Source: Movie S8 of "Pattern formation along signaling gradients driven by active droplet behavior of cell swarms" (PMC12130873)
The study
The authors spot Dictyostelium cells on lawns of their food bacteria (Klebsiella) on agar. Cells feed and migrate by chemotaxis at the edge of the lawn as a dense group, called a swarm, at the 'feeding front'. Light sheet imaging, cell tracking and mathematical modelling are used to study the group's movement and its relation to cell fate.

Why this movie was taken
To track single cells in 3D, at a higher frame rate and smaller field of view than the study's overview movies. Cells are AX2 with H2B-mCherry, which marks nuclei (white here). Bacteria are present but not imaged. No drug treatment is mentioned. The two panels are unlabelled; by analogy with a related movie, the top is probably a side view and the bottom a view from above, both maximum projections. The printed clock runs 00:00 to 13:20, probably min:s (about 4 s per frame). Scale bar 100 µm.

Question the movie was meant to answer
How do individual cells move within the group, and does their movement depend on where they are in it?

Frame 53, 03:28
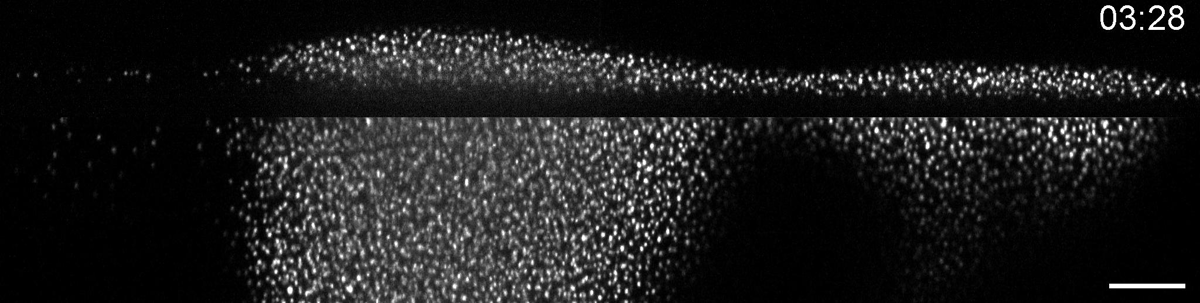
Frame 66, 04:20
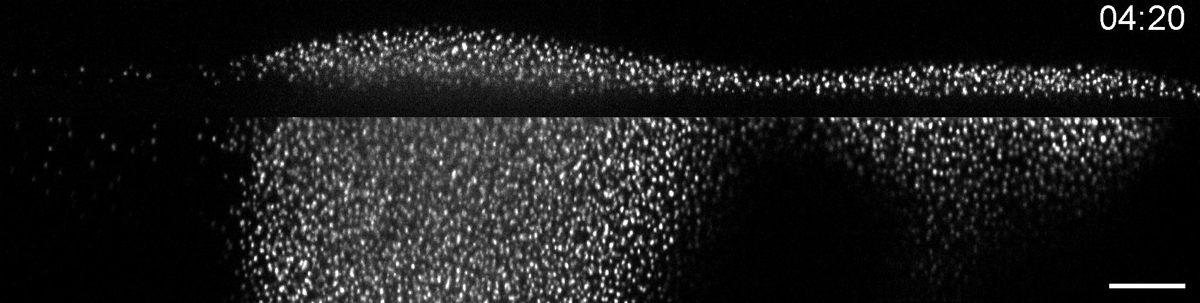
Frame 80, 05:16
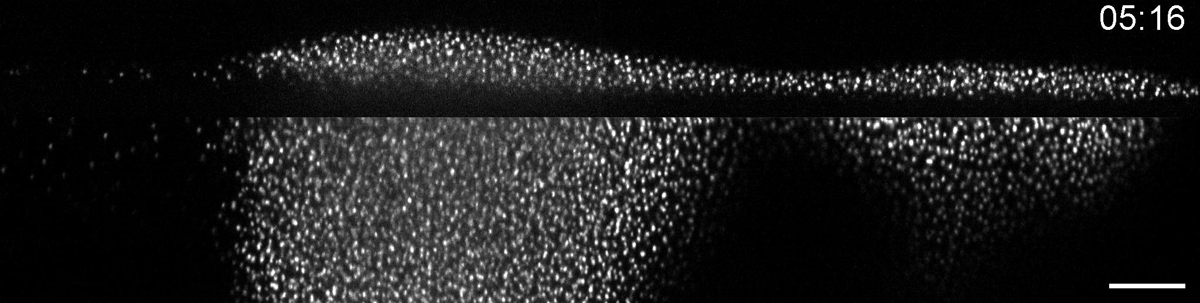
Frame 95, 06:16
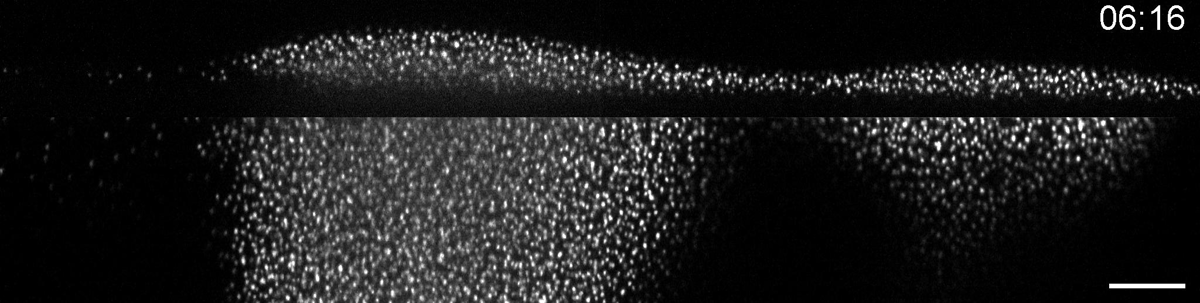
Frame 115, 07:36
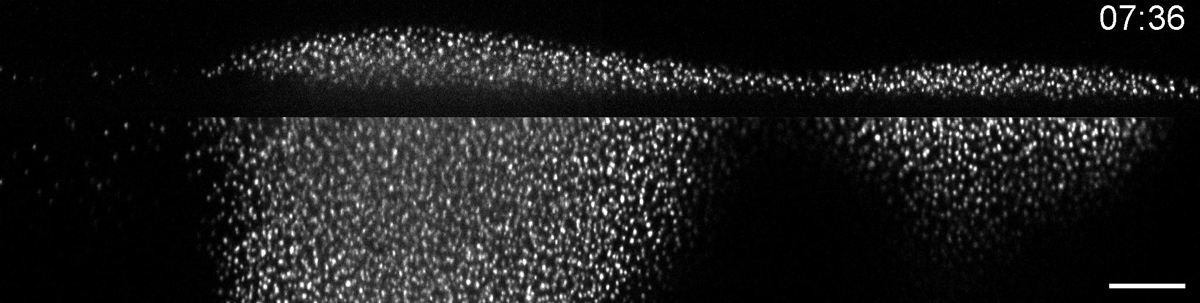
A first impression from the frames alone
An overtaken forager may switch from holding station to marching as the margin reaches it. In the close-ups the outermost nucleus of this outpost keeps almost the same position along the travel axis from about 03:24 to 06:04, shifting mainly sideways, while the dense margin closes on it. From about 06:16 to 07:36 what looks like the same nucleus moves forward at roughly 10 µm/min, the pace of swarm cells. If real, a slow outlying cell acquires the group heading within about a minute of the crowd's arrival. That would fit a forager with food all round suddenly exposed to a gradient created by the swarm's consumption, or contact-dependent recruitment. Earlier notes say foragers are probably absorbed but do not describe a switch. Identity across sampled frames about 20 s apart is uncertain, and a swarm cell could have replaced the forager as the outermost nucleus.

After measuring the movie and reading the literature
The "switching" cell is two different cells
The amoeba that seemed to wait for the advancing crowd and then start marching is really two cells: the slow one drifted sideways out of view, and a second cell, which was already marching, passed it and became the outermost one.

First, what could not be done. The side view cannot follow the two cells, and no other opened movie can test the event: S9 lacks cells ahead and in S4 they fade before the front arrives. The result rests on one view of one movie.

The first reader saw the outermost nucleus of a small outpost hold its place while the swarm closed in, then march at swarm pace, and asked whether a forager had been recruited. It also warned that one cell might have replaced another. In this one event, that is what happened.

At the full 4 s rate the outpost resolves into separate nuclei. Cell A stands near x = 200 px from about frame 43 and slides sideways until it leaves through the top border around frames 91-98. It was not a settled forager: over frames 17-43 it had moved forward at 11.7 µm/min. It leaves about 40 µm ahead of the margin, so its later response is unseen. Cell B appears at x = 235 in frame 23, already moving, and keeps going at 6-12 µm/min over frames 35-109, with no waiting phase. B passes A's position as A exits. The two are tracked together in 76 frames, never less than 14 px apart, while neither moves more than 2.1 px per step. The outermost position did behave as described; the single-cell reading is wrong.

Do other overtaken cells switch? Nine tracks were first seen at least 65 µm ahead and later came within 60 µm of the margin. Three sped up, five slowed and one did not change. Of the four that began slow, three sped up, to 2.2-4.0 µm/min, well below the roughly 8 µm/min of cells at the margin. In the side view one nucleus stays near x = 205 while marching cells pass it. A general switch is not supported. The modest gains match the 3-4 µm/min at which the paper finds bacteria pushed ahead of the swarm (Fig. S6), so passive carriage, contact and chance remain open; brief phases of 6-8 µm/min in tracks 76 and 1112 exceed carriage. Cause is untested.

The paper plots mean velocity by position and a few tracks ahead of the swarm, without analysing overtaken cells. The nearest known result is directional bias confined to a travelling Dictyostelium ring and a few tens of microns around it (PMC8378850); steering after depletion of saturating attractant is established (PMC7066204).

Verdict: an identity swap, nothing new established.

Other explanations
1. Same cell switches on the margin's arrival (about 2%). For: only the outermost rank in sparse frames. Against: full-rate tracks of A and B.

2. Tracker exchanged A and B (below 1%). Against: separation never under 14.3 px, maximum step 2.1 px, crops agree.

3. For the 3 of 9 other tracks that sped up (not the flagged event; all inference):
(a) Passive carriage by bacteria pushed ahead of the swarm (about 40%). For: the paper's PIV gives bacteria about 3-4 µm/min at the leading edge (Fig. S6), close to the 2.2-4.0 µm/min here. Against: track 76 briefly reached 7.8 and 1112 6.4 µm/min.
(b) Response to the self-generated gradient, or contact with pioneers (about 30%). For: brief fast phases; track 76 had a neighbour 10-13 µm away around its onset, so contact cannot be excluded. Against: 5 of 9 tracks slowed.
(c) Ordinary wandering (about 30%). For: forward speed of cells 100-220 µm ahead has SD about 4.5 µm/min, and changes go both ways.

4. The brightening of tracks 76, 1112 and 532 may be a change of depth or less light scattering; not tested.

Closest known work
PMC8378850 (nearest; opened at selected passages): Dictyostelium ring in a self-generated oxygen gradient; significant migration bias only in the ring and a few tens of microns behind and in front of it. Same: outward bias begins only near a travelling ring. Differs: oxygen, no bacterial lawn, no single-cell switch in the passages read.

PMC12130873 (source, opened at selected passages): same experiment; velocity by position and the snowplough; no forager switch.

PMC4794234 (opened at selected passages): folate gradient lies in front of the wave and is made by the cells in it. No overtaken scattered cells in the passages read.

PMC7066204 (opened at selected passages): saturated cells start to steer once attractant is depleted; a wave can recruit varying numbers of cells. This is the principle the first reader invoked.

What is left as new: nothing established.

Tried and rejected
Side-view check of the swap: failed, A and B are not traceable there. A margin from detection density was thrown off by the outpost and replaced by an intensity-based margin. Pooled speed against distance steps from about 1 µm/min at 75-100 µm to 5.5 at 60-75 µm, but near bins mix in swarm-born pioneers such as B; restricted to cells first seen far ahead, cell means are about 0 or backward beyond 45 µm, and 2.6 at 30-45 µm from 3 cells (-0.2, 4.3, 3.8). Track 532 (1.6, then 3.7, then 15.4 µm/min) looks like a switch but was first seen only about 67 µm ahead and fell outside the criterion of a check, so it is not counted. Late forward phases in tracks 69 (4.9) and 416 (2.4 µm/min), frames 161-201, are noted. The S4 kymograph failed: nuclei ahead fade before the front arrives. Positive control: the tracker gives about 8 µm/min at and behind the margin and about 0 far ahead. An earlier wording that cells switch before contact is withdrawn.

